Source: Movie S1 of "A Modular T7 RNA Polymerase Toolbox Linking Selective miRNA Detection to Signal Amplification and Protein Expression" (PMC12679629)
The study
The authors build cell-free DNA/RNA circuits in which a "T7-Lock" hairpin hides the T7 promoter strand. A matching microRNA key is designed to open the lock, so that the promoter can bind a DNA template for T7 RNA polymerase. They test the design with RNA and protein outputs.

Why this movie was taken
To compare two outputs gated by the same lock and key, side by side. There are no cells. A cherry-shaped mold holds two mixtures: the leaf has a transcription mix with a folded template for Spinach, an RNA aptamer that fluoresces GFP-like (green) when bound to the dye DFHBI; the fruit has a transcription-translation mix (PURExpress) with an mCherry gene (red fluorescent protein). Both contain 12.5 nM miRNA-141 T7-Lock and receive 250 nM miRNA-141; conditions are given as 37 °C. Fluorescence imaging, single view; printed clock 0.0 to 6.0 hours, scale bar 5 mm. The frame interval is not stated.

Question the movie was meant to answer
Does fluorescence change in each compartment after miRNA-141 is added, and if so, when and how fast?

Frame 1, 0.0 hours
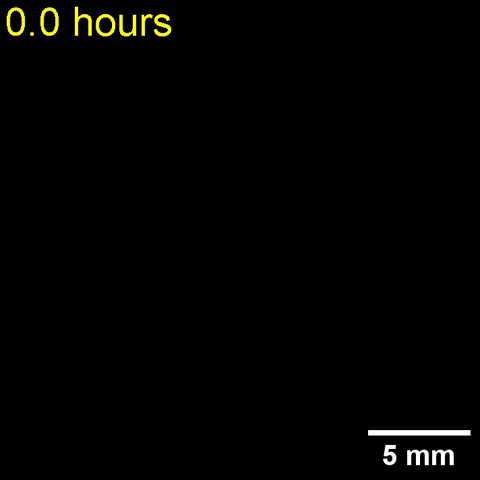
This is gene expression without cells, with two mixtures held in one mold and switched by the same RNA input. T7 RNA polymerase starts efficiently only from a double-stranded promoter, and the T7-Lock hairpin keeps one promoter strand hidden. miRNA-141, in 20-fold excess over the lock, should pair with the hairpin and open it, probably by strand displacement, freeing that strand to complete the promoter on the DNA template.

From there the outputs differ. In the leaf, the polymerase needs only to make Spinach RNA, which folds and holds DFHBI rigidly enough to fluoresce. In the fruit, PURExpress ribosomes must also translate the mRNA, and mCherry must fold and oxidise its chromophore, a step known to take tens of minutes. The movie therefore probes how quickly each output follows the shared key, and I would expect Spinach to lead.

At 0.0 hours neither compartment has accumulated detectable reporter: leaf and fruit are both indistinguishable from background, even brightened 16-fold. That fits free DFHBI being nearly dark and no mature mCherry being present. It does not show that the locks are still closed, since opening and early transcription would be invisible, and a display cutoff could hide weak signal.

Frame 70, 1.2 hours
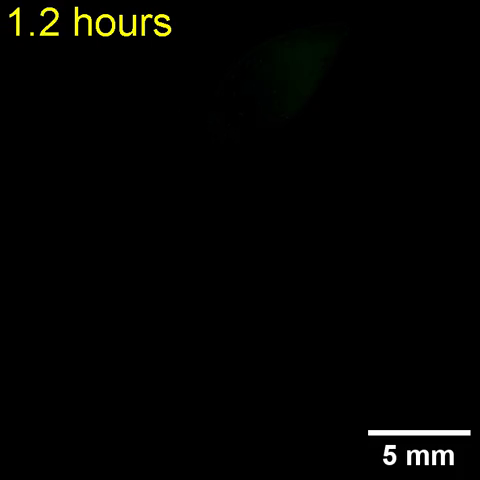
The leaf mixture has now made enough folded Spinach to light DFHBI detectably, so T7 RNA polymerase is evidently transcribing there. The leaf stays at background through 1.0 hours, shows a first trace at 1.1 hours and is weakly lit by 1.2. Each completed promoter can be transcribed repeatedly, so 12.5 nM lock could yield far more Spinach, probably the excess needed to bring dye binding into view. The delay therefore need not be slow lock opening: RNA was probably building up below the display cutoff, which could also make a gradual rise look like a sudden onset.

Spinach signal starts in the leaf's pointed half, strongest a little behind the tip, and fades toward the base. Uneven liquid depth, lighting or incomplete mixing of the key could each explain this; it need not be a travelling reaction.

The fruit shows no detectable mCherry, as expected if translation and chromophore maturation add delay, though detection may differ between channels. Without a no-key control in view, promoter leak cannot be excluded.

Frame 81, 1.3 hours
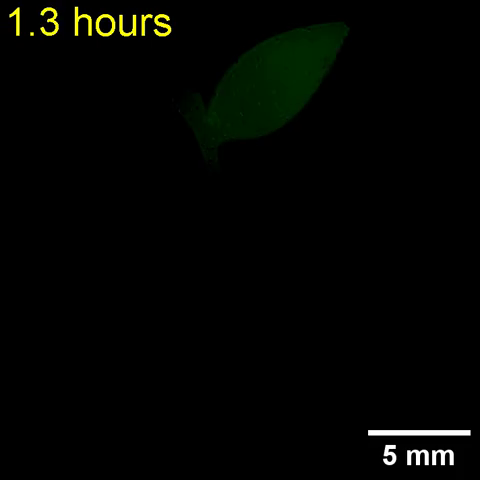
Spinach is now accumulating throughout the leaf, as expected if T7 RNA polymerase is copying the opened templates repeatedly. In about 11 minutes the signal climbs about fourfold in the pointed third, while the leaf base and then the adjoining stem rise out of background, with no sign yet of slowing. The display cutoff exaggerates that fold change, so it is not a transcription rate.

The later appearance of the base does not look like RNA spreading from the tip: an RNA this size would need many hours to diffuse several millimetres. Once visible, the base gains as fast as the pointed end and simply trails it by several minutes. Local synthesis everywhere, with a slightly staggered start, fits this. Deeper liquid or better light at the pointed end would have made the signal climb faster there, so uneven mixing of the key, uneven warming or a slightly higher background near the tip are likelier causes of its lead. The fainter stem is probably the same mix crossing the cutoff later still, though light scattered from the leaf could contribute.

The fruit still shows no detectable mCherry, so the RNA output leads so far.

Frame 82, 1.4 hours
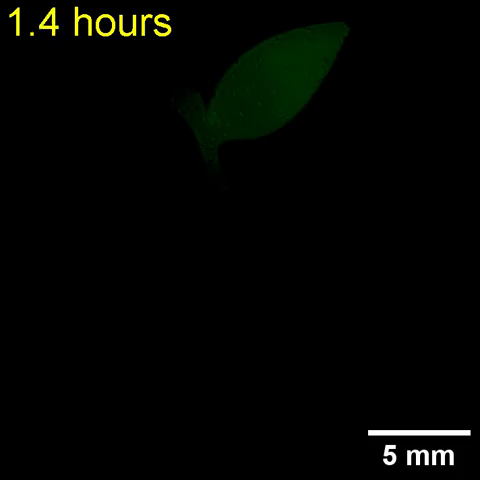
The leaf mixture continues to build up folded Spinach at the pace it had just before. Only one minute separates this moment from the last, so the step is small: the leaf gains about 8%, the same amount as in each of the preceding few minutes. T7 RNA polymerase is therefore not visibly slowing, and the larger jump before simply spanned more time. The stem, being closer to the cutoff, gains proportionally most.

Spinach becomes visible about 0.2 mm farther down the stem toward the fruit. RNA diffusion might cover about half of that in a minute, so this step alone does not exclude it. But the visible end has moved at about this pace for some eight minutes, and diffusion slows with distance, while the stem's upper end brightens at the same time. Local transcription, crossing the cutoff later lower down, therefore remains the simpler explanation, although slow liquid flow is not excluded.

The fruit shows no detectable mCherry, so its longer route through translation and chromophore maturation has not yet yielded visible output.

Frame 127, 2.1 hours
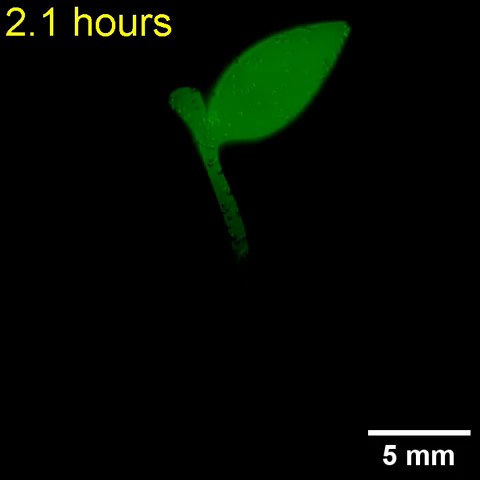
T7 RNA polymerase keeps adding Spinach, and the leaf ends about 3.3-fold brighter than at 1.4 hours, but the pace is already easing. The gain per minute falls by about 40% between the start and end of this interval, with no plateau yet. A constant number of opened promoters working at full speed would give even steps, so transcription may be slowing or free DFHBI may be becoming scarcer. A nonlinear display could contribute.

The leaf's gradient evens out and then slightly reverses. The pointed third begins about 30% brighter than the base, but the base gains faster and is marginally brighter by 2.1 hours. A fixed difference in liquid depth or lighting could not do that alone. The base probably started a few minutes later and holds a somewhat deeper or better-lit layer.

Spinach signal in the stem extends roughly 4 mm farther toward the fruit by about 1.7 hours, much too fast for RNA diffusion. It then nearly stops advancing while the stem keeps brightening. Local synthesis becoming visible up to the end of the leaf mix fits this better than a spreading front.

The fruit still shows no detectable mCherry, so the RNA output leads by about 1.0 hour at this display sensitivity.

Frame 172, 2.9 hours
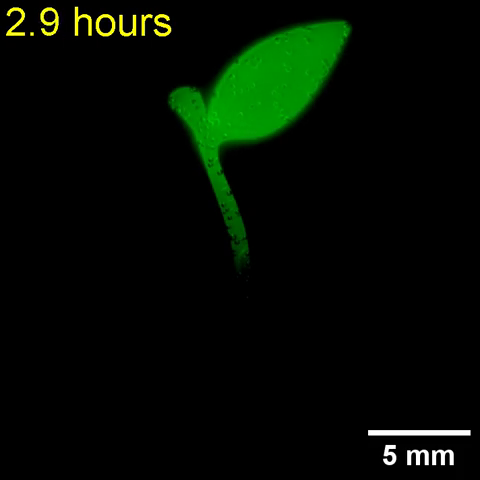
Spinach is still accumulating in the leaf, but ever more slowly. The leaf gains only about a third in brightness over 0.8 hours, after a 3.3-fold rise in the previous 0.7 hours, and the gain per minute more than halves within this interval. The easing seen by 2.1 hours has therefore continued smoothly, without an abrupt stop. Free DFHBI may be running low, so new aptamers stay dark, or T7 RNA polymerase may be slowing as nucleotides are used, pyrophosphate ties up magnesium or the enzyme loses activity. Fluorescence alone cannot separate these, and a compressed display scale could mimic slowing.

The stem brightens proportionally more than the leaf, by about 70%, partly because it became visible later and a display cutoff exaggerates gains in weaker signal. Its visible end creeps about 0.6 mm toward the fruit, slow enough that RNA diffusion could now contribute alongside local synthesis.

The fruit shows no detectable mCherry, extending Spinach's visible lead to about 1.8 hours. That is longer than chromophore maturation alone would probably require, so slow protein accumulation or weaker detection likely contributes.

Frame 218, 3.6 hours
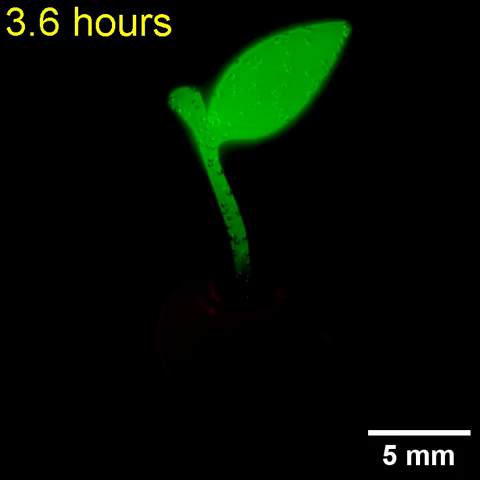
The fruit mixture has now completed the longer route to its output: T7 RNA polymerase transcribes the gene, PURExpress ribosomes translate it, and enough mCherry has matured to detect. A trace appears beside the stem junction at about 3.4 hours, and by 3.6 hours faint signal extends along one side of the fruit. The leaf itself shows no such signal, so spillover from Spinach is unlikely.

mCherry therefore becomes visible about 2.3 hours after Spinach. Chromophore maturation probably explains only part of that lag: it took about 50 minutes in yeast (PMC8938947) and 60–80 in E. coli (PMC3796512). Slow protein accumulation and a different detection cutoff likely add to it, so it is not a translation time. The first spots lie on the rims of ring-shaped features, probably bubbles, which may gather light. The patchiness elsewhere probably reflects liquid depth, mold edges or lighting, since all of it sits near the cutoff, although uneven mixing or oxygen supply could contribute.

Spinach still accumulates in the leaf, gaining only about 12% over 0.7 hours. This extends the slowdown without revealing whether dye or transcription is limiting. The stem again gains proportionally more, while its visible end barely advances.

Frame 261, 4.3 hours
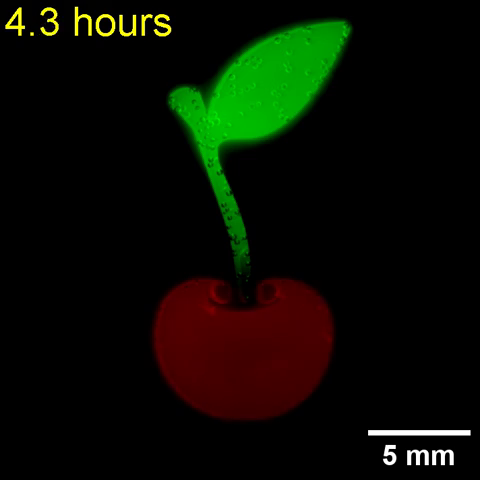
The fruit mixture is now accumulating mature mCherry throughout. Faint signal covers most of the fruit by 3.7 hours and outlines all of it by 3.9, then climbs in fairly even steps to 4.3 hours with no plateau. The early patchiness has largely evened out, which supports the idea that it came from signal near the display cutoff, not from expression confined to one side. The centre brightens along with the rim, so oxygen entering from the edge does not appear to limit chromophore oxidation.

The steady rise suggests sustained protein production in PURExpress, but mCherry reports synthesis late. Some of this gain is probably protein translated earlier and only now maturing, so it cannot show how fast ribosomes are working at this moment.

Spinach in the leaf gains only about 4%, extending its slowdown, so the two outputs are now in different phases. The notch between stem and fruit stays mostly dark, but a faint streak carrying a little of both signals begins to show in line with the stem. It is too weak to tell a film of liquid or guided light from slight mixing.

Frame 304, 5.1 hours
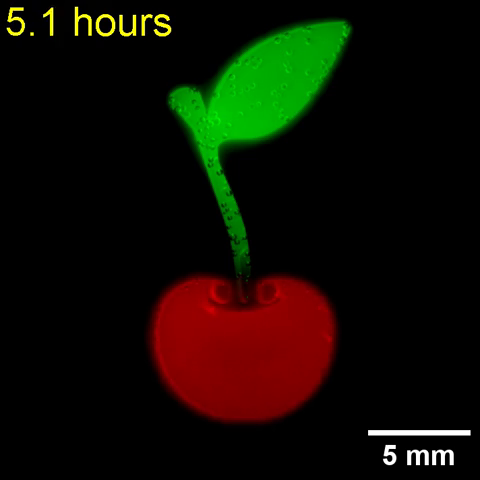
The fruit mixture is still producing mature mCherry, and its signal roughly doubles while the whole fruit brightens together. The pace eases by about 15% within the interval, with no plateau. This helps with the uncertainty left at 4.3 hours: mCherry matures with a half-time of about 50 minutes in yeast (PMC8938947), so if translation had stopped when signal first appeared near 3.4 hours, most of the rate should be gone by now. PURExpress ribosomes have therefore probably kept translating well into this period, though perhaps less fast.

Spinach in the leaf gains less than 1%, all of it before about 4.6 hours, so its net accumulation has reached a plateau. mCherry is still climbing steeply through brightness levels at which Spinach had already slowed sharply, so display compression alone probably does not explain the Spinach slowdown, if both channels are scaled alike. Exhausted dye, stalled transcription or RNA loss balancing synthesis could each explain it.

The mCherry streak in the notch at the stem's lower end is now clearer. Scattered light or a thin film of fruit mix could produce it, so it does not establish mixing.

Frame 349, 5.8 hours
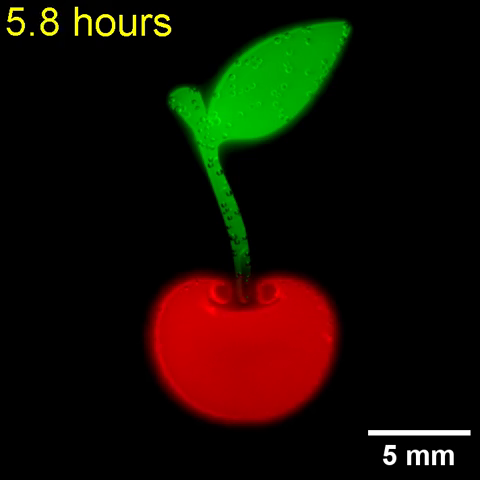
The fruit mixture is still maturing mCherry, but more slowly. Its signal rises by about 40%, and the gain per minute is roughly a quarter lower than in the previous interval and about a third below its pace around 4 hours. The centre and rim slow together, so oxygen supply from the edge is not the obvious limit. PURExpress may be running down its energy supply or losing active ribosomes, and mRNA may have stopped accumulating; PURExpress batch reactions usually stay active for a few hours (PMC11744927). Because mCherry matures late, the slowing probably reflects translation that had eased an hour or so earlier. A compressed display at high brightness could also contribute. One mRNA can be translated many times, so mCherry cannot show whether T7 RNA polymerase is still using the opened promoters.

Spinach in the leaf does not change measurably, confirming the plateau without revealing its cause. The mCherry streak in the notch brightens along with the fruit and reaches only about 0.3 mm higher, comparable to the widening glow around the fruit's free edge. The stem above stays free of it, which favours scattered light or a thin film of fruit mix over progressive mixing.

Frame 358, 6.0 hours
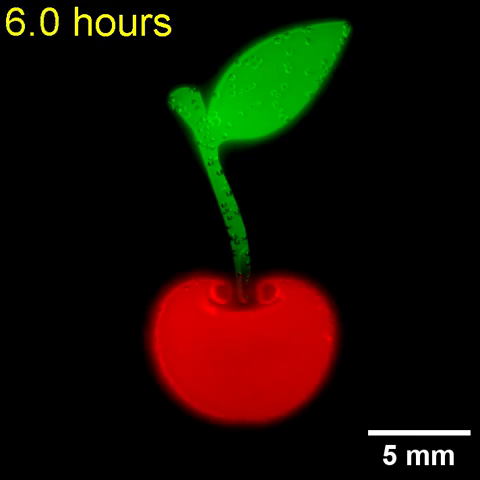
The fruit mixture is still maturing mCherry when the recording ends. Its signal gains about 5% over this short interval, close to the reduced pace of the past half hour, and the whole fruit brightens together. PURExpress output has slowed since about 4.3 hours but not stopped, although part of this last gain is probably protein translated earlier. Spinach in the leaf shows no change, so its plateau holds and its cause stays unresolved.

Over the six hours, Spinach became visible at 1.1 hours, rose fastest in roughly its first quarter-hour, slowed steadily and was level from about 4.6 hours. mCherry appeared near 3.4 hours and never plateaued, so its final yield is unknown. The order fits RNA output needing fewer steps than protein output, but different display cutoffs make the lag approximate, and brightness cannot be compared between reporters. Both outputs followed miRNA-141 addition; without a no-key control, this view alone cannot prove that the key opened the locks.

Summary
Without cells, this system uses one microRNA to switch on two outputs. By design, miRNA-141 opens the T7-Lock hairpin, freeing a promoter strand to pair with the DNA template so that T7 RNA polymerase can transcribe it. In the leaf, the transcript is Spinach, which fluoresces once it folds and binds DFHBI. In the fruit, PURExpress must also translate mCherry mRNA, and the protein must fold and oxidise its chromophore.

Neither reporter was detectable at 0.0 hours. Spinach became visible in the leaf at 1.1 hours, rose fastest in roughly its first quarter-hour, was already slowing by 2.1 hours and was level from about 4.6 hours. mCherry appeared at about 3.4 hours, filled the fruit by about 3.9 hours and rose to 6.0 hours without a plateau, its pace easing by about a third after 4.3 hours. Spinach started a few minutes later at the leaf base than near the tip, and later still down the stem, but its visible edge moved much too fast for RNA diffusion, so local synthesis with a staggered start fits best. The two signals overlap only in a faint streak in the notch, which does not establish mixing.

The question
Yes, fluorescence rises in both compartments after miRNA-141 is added. Spinach is absent at 0.0 hours, weak at 1.4, strong at 2.9 and unchanged between 5.1 and 6.0. mCherry is still undetectable at 2.9 hours, clear at 5.1 and stronger at 6.0, so it trails Spinach by about 2.3 hours at this sensitivity.

The movie answers clearly whether and in what order the outputs appear, but only partly when and how fast. A display cutoff probably hides the true onsets, and uncalibrated brightness gives neither molar rates nor a comparison between reporters. Without a no-key control, it cannot show that the key caused either rise.

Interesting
First, Spinach levels off while mCherry keeps rising. The slowdown begins within half an hour of onset and is smooth; its cause is not clear. DFHBI could be exhausted, transcription could stall, or RNA loss could balance synthesis. In a T7 assay with the related Broccoli aptamer, output plateaued at a level that rose with template (PMC7948468), so dye need not be the limit. Adding DFHBI late would test the first, while measuring Spinach RNA over time would address all three.

Second, mCherry production eases by about a third between 4.3 and 6.0 hours. Energy or ribosome activity may be running down in PURExpress; I am only moderately confident, because the display could be nonlinear. Raw intensities, and extra energy mix or mRNA added at 4 hours, would separate these, while blocking translation would reveal how much gain is late maturation.

Third, mCherry's 2.3-hour lag exceeds its maturation time of roughly 50–80 minutes measured in cells (PMC8938947, PMC3796512). Slow protein accumulation, weak detection or less efficient lock opening in PURExpress could contribute; I cannot rank them. Purified mCherry standards would give the detection limit, and a pre-assembled promoter run alongside would show whether unlocking costs time.

